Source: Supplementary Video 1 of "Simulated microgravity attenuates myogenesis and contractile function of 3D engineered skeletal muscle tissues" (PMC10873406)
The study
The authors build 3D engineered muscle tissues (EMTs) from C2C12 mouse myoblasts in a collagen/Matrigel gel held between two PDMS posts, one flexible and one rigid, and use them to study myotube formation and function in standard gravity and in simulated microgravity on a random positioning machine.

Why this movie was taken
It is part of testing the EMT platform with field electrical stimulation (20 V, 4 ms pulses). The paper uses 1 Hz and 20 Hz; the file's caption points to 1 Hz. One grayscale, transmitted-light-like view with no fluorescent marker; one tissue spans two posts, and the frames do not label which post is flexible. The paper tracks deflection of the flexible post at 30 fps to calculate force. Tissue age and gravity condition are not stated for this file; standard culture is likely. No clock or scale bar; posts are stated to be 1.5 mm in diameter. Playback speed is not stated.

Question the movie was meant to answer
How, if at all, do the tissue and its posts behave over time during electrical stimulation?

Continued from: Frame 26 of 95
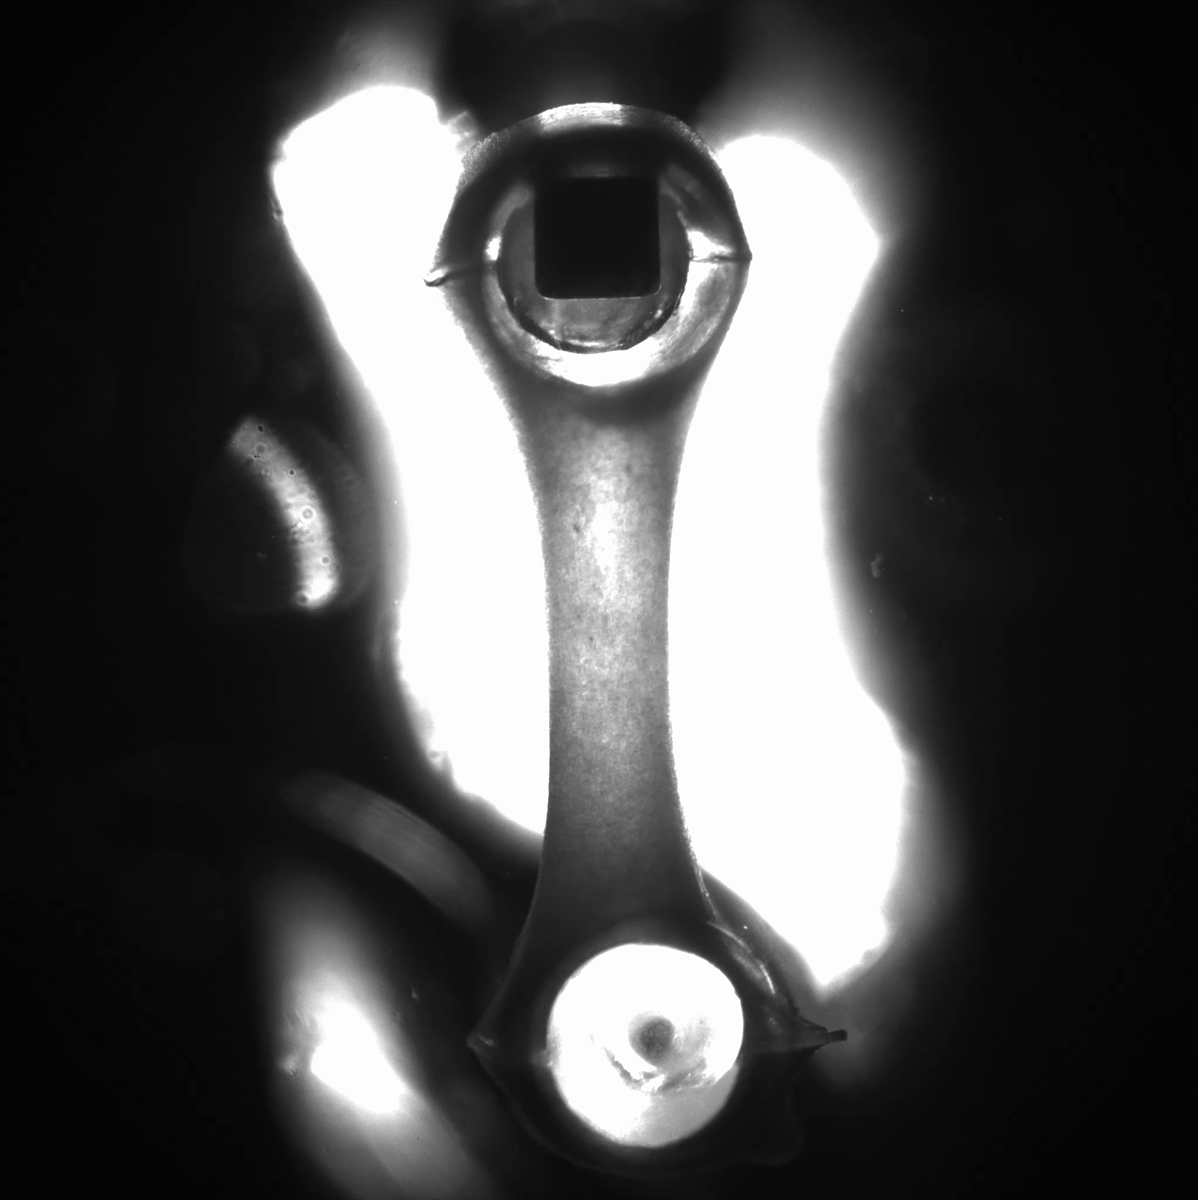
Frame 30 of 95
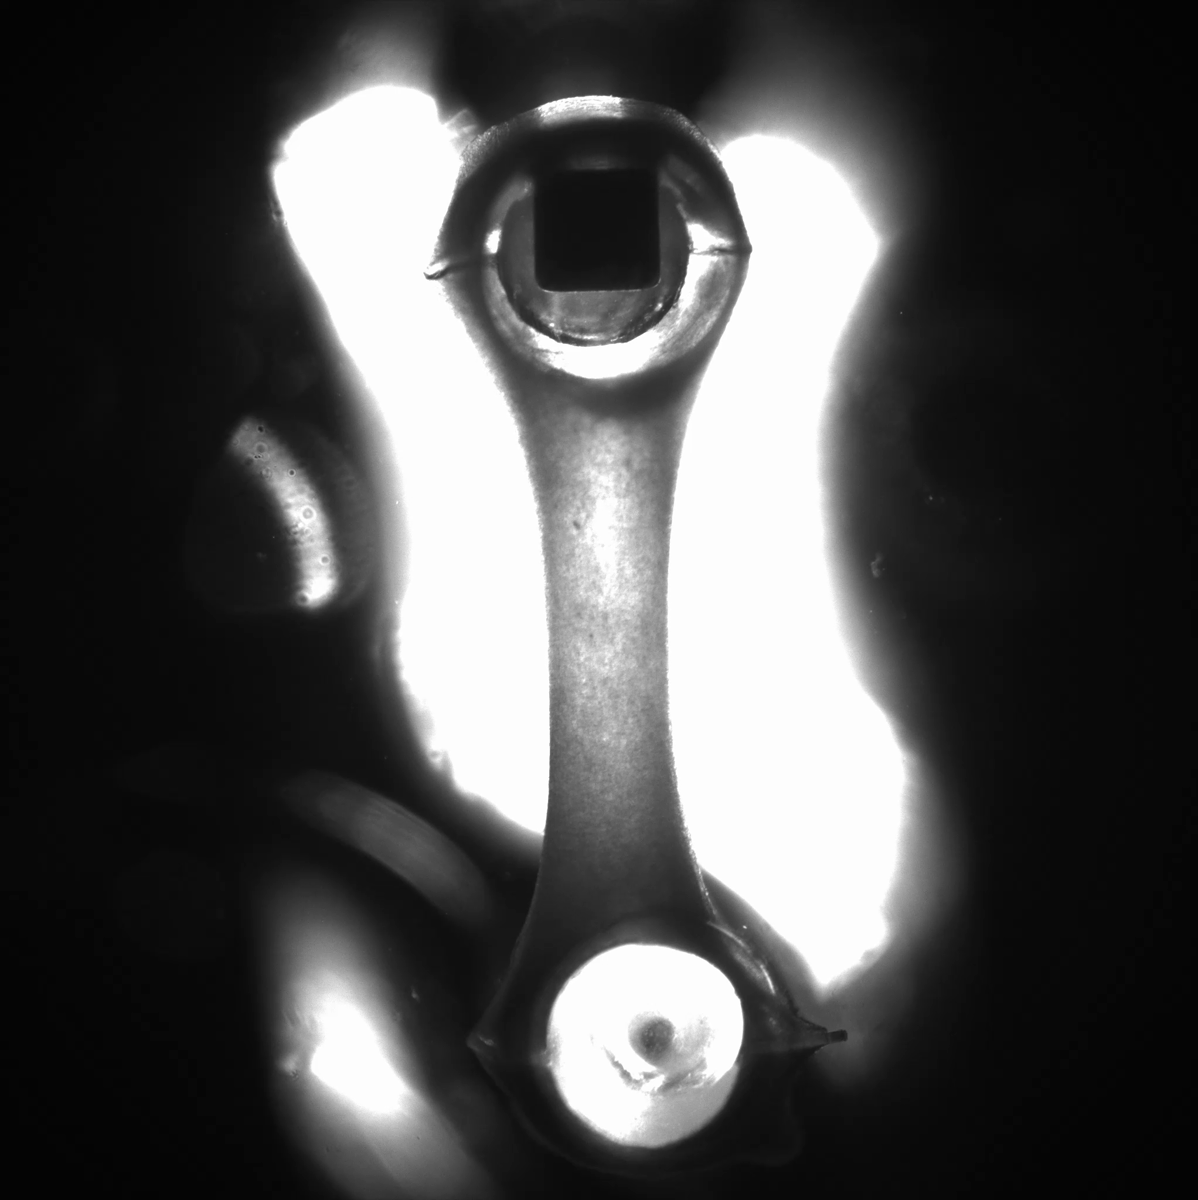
The myotubes keep relaxing, and the bent post continues to stretch the strip out. The flexible post and its collar move another 0.05 to 0.06 mm away from the fixed post, in steps that shrink steadily, while the fixed post stays put. About three fifths of the peak deflection near 0.22 mm is now recovered, leaving roughly 0.09 mm. Most of that remaining shortening lies between the dark speck and the flexible post, the part that was slower to let go.

The slowing return fits two things ending together: the straightening post has less elastic force to give, and fewer myosin heads probably remain attached as the sarcoplasmic reticulum takes up calcium. Viscous drag from the collagen/Matrigel could also stretch out this tail, and post motion alone cannot separate it from slow calcium clearance. At 30 frames per second, the tissue is about 0.4 s past onset, so a 1 Hz rhythm would leave time to relax further before another pulse.

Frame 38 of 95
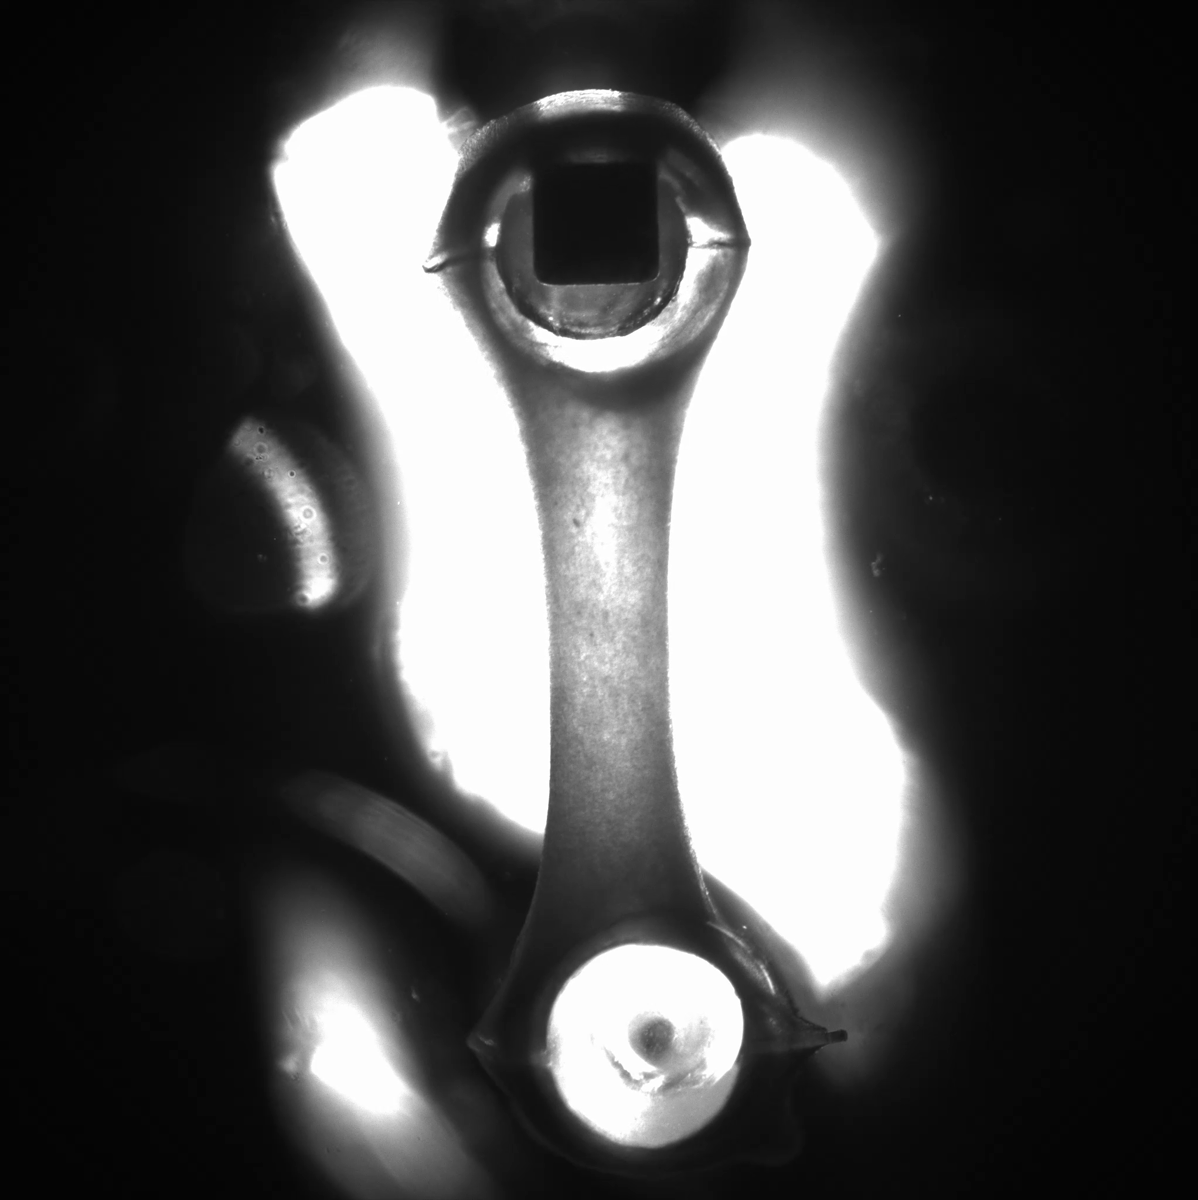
The myotubes carry on relaxing, but the relaxation pauses briefly partway through, as if a few of them pull again. The flexible post moves about 0.05 mm further from the fixed post in all. Around frames 33 to 36 it nearly stops, and the dark speck slips back very slightly toward the fixed post before the return resumes. The collar edge on the side away from the speck lags in this pause, the same side that led the faint early pull. The same group of myotubes may be contracting weakly on its own, although a small response tied to the stimulus cannot be excluded.

About 0.04 mm of deflection remains, so the strip is not yet back to its starting length, and it has not slipped off either anchor. In most myotubes cytosolic calcium has probably fallen far, leaving few active cross-bridges. The slow tail could still reflect late calcium clearance or gel viscosity.

At 30 frames per second, this is about 0.7 s after onset with no second large pull, which fits 1 Hz pacing and argues against 20 Hz, where twitches would be expected to fuse.

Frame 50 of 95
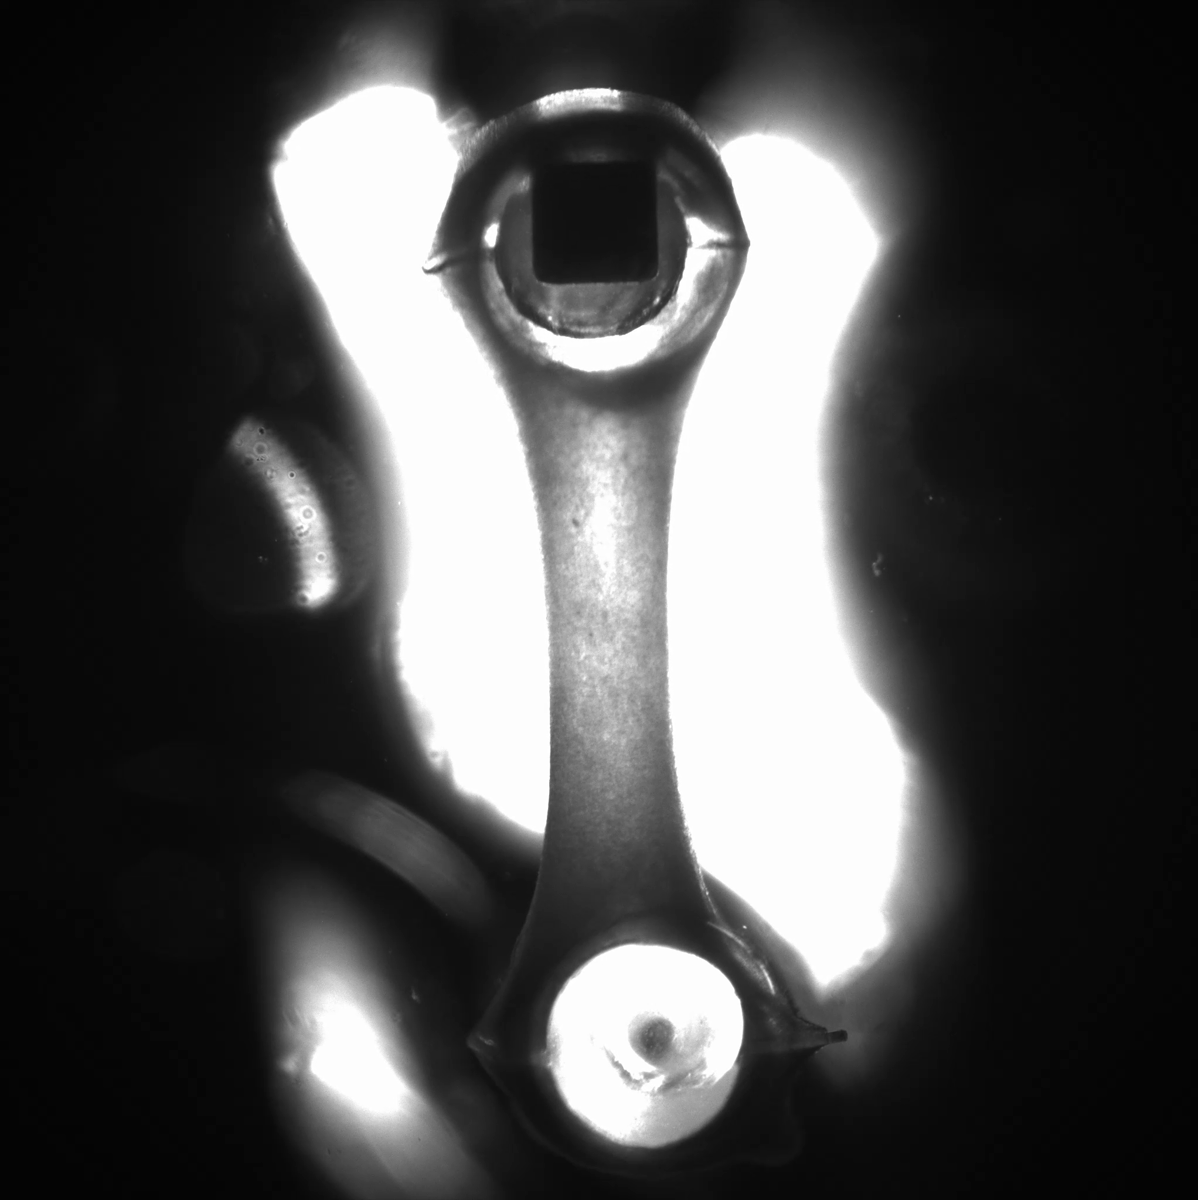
The myotubes are near rest for most of this interval, and the tissue begins a second pull at its very end. The flexible post creeps about 0.025 mm further out, ever more slowly, and comes within about 0.02 mm of its starting position by frame 48. The dark speck is almost home and the fixed post is steady. Calcium is probably stored again in the sarcoplasmic reticulum in most myotubes, with few cross-bridges active.

At frame 49 the strip pulls by a few thousandths of a millimetre, more at the collar edge away from the speck. In the last step the collar's side ridges move about 0.025 mm toward the fixed post and the post about 0.015 mm. The ridges also moved further than the post at the start of the first twitch, perhaps because the collar's edges tighten as it takes up load.

If this is an onset, it comes about 32 frames after the first, or 1.07 s at 30 frames per second. That would suit pacing near 1 Hz, but a larger bend must follow to confirm it.

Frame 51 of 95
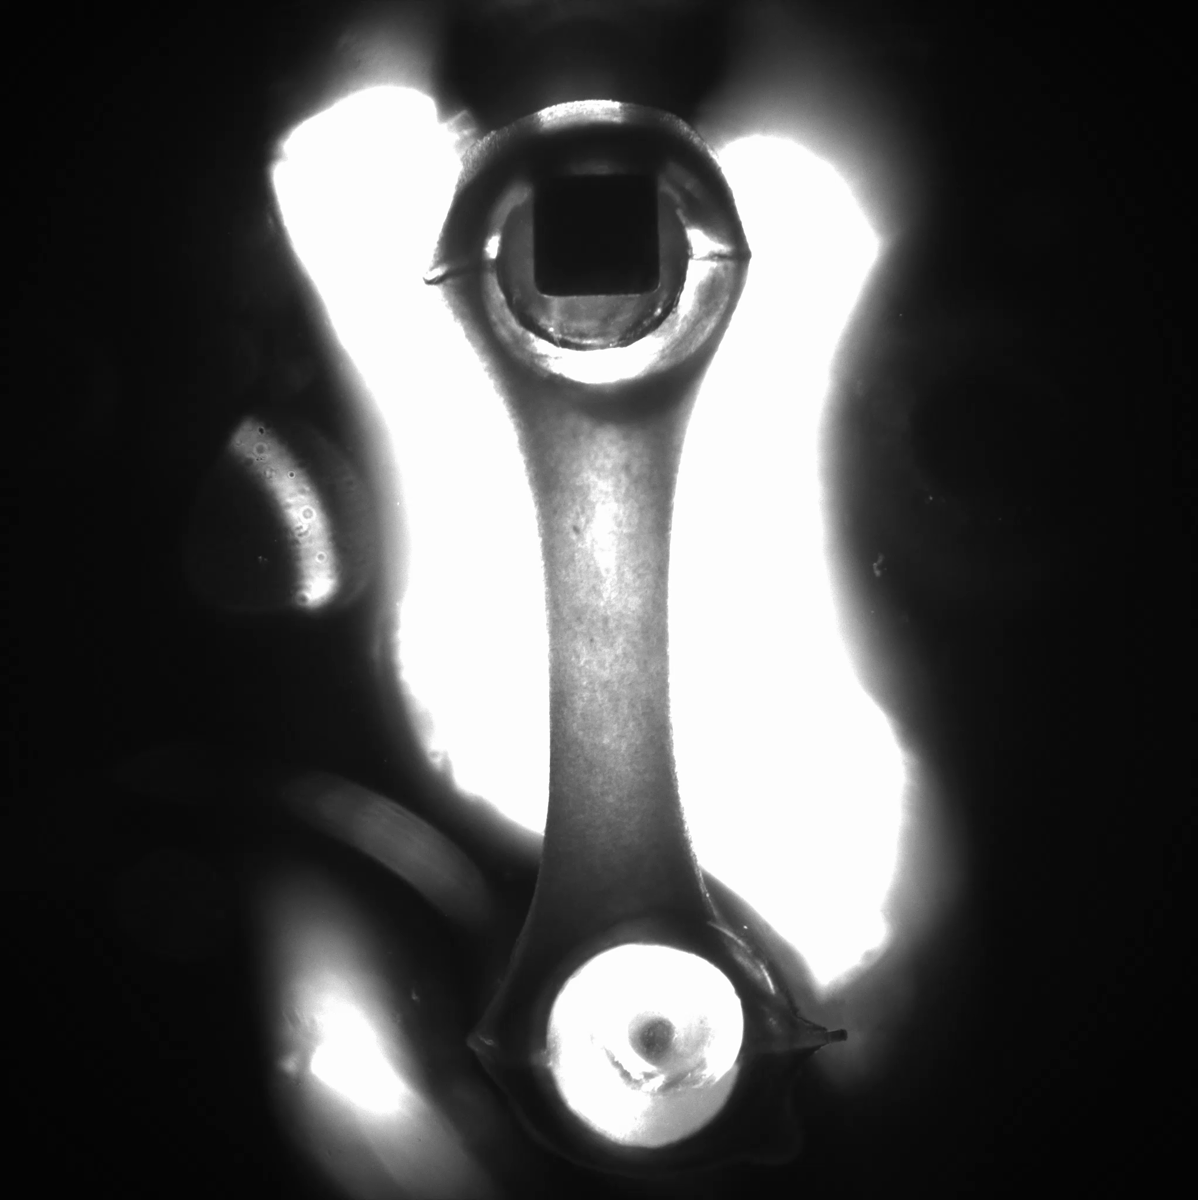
The myotubes are contracting again, which confirms that the faint shift in the last note was the start of a second twitch. In one frame step, the flexible post and its collar move about 0.09 mm toward the fixed post, which stays put. The dark speck follows by a little over half that, so shortening is again shared along the strip.

The step is somewhat smaller than the matching 0.12 mm step of the first twitch, but this pull was already further along one frame earlier, and the post reaches almost the same position, about 0.13 mm from its start. It comes 32 frames after the first fast step, or 1.07 s at 30 frames per second. Pacing near 1 Hz is now the best reading, although pulses are unmarked and one interval cannot exclude a spontaneous rhythm. The small excess over 1 s could come from the true frame rate or the stimulator.

The similar rise suggests that the myotubes recovered excitability between twitches and that the sarcoplasmic reticulum probably refilled enough for another large calcium release. Whether the full force is matched depends on the coming peak.

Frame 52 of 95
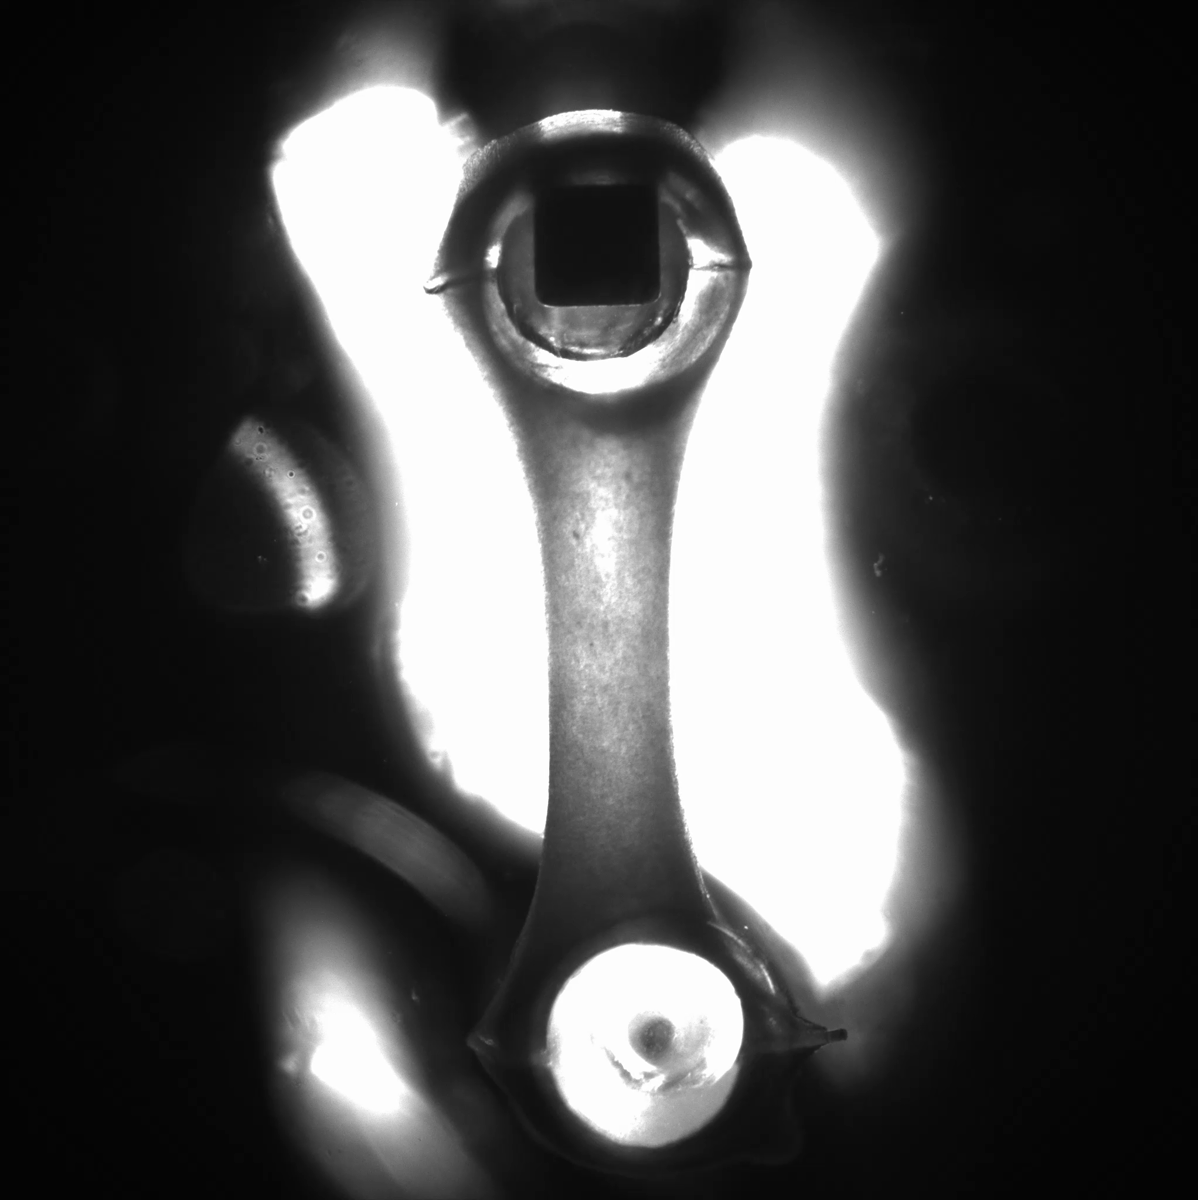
The myotubes are still shortening, and the second twitch is slowing as it rises, as the first did. The flexible post and its collar travel another 0.07 to 0.08 mm toward the fixed post, less than in the previous step, while the fixed post stays put. The dark speck follows by roughly half as much, so the strip again shortens on both sides of it and its collar does not slip on the post.

The corresponding step of the first twitch was about 0.06 mm. The small difference could come from where in the rise each frame happened to fall, so I see no sign of fatigue or of a stronger second response. The match suggests that a similar set of myotubes is recruited and that calcium release is repeatable. The slowing probably reflects rising post resistance as calcium release ends. Deflection is about 0.2 mm, close to the first peak near 0.22 mm, but the second peak itself has not been seen yet.

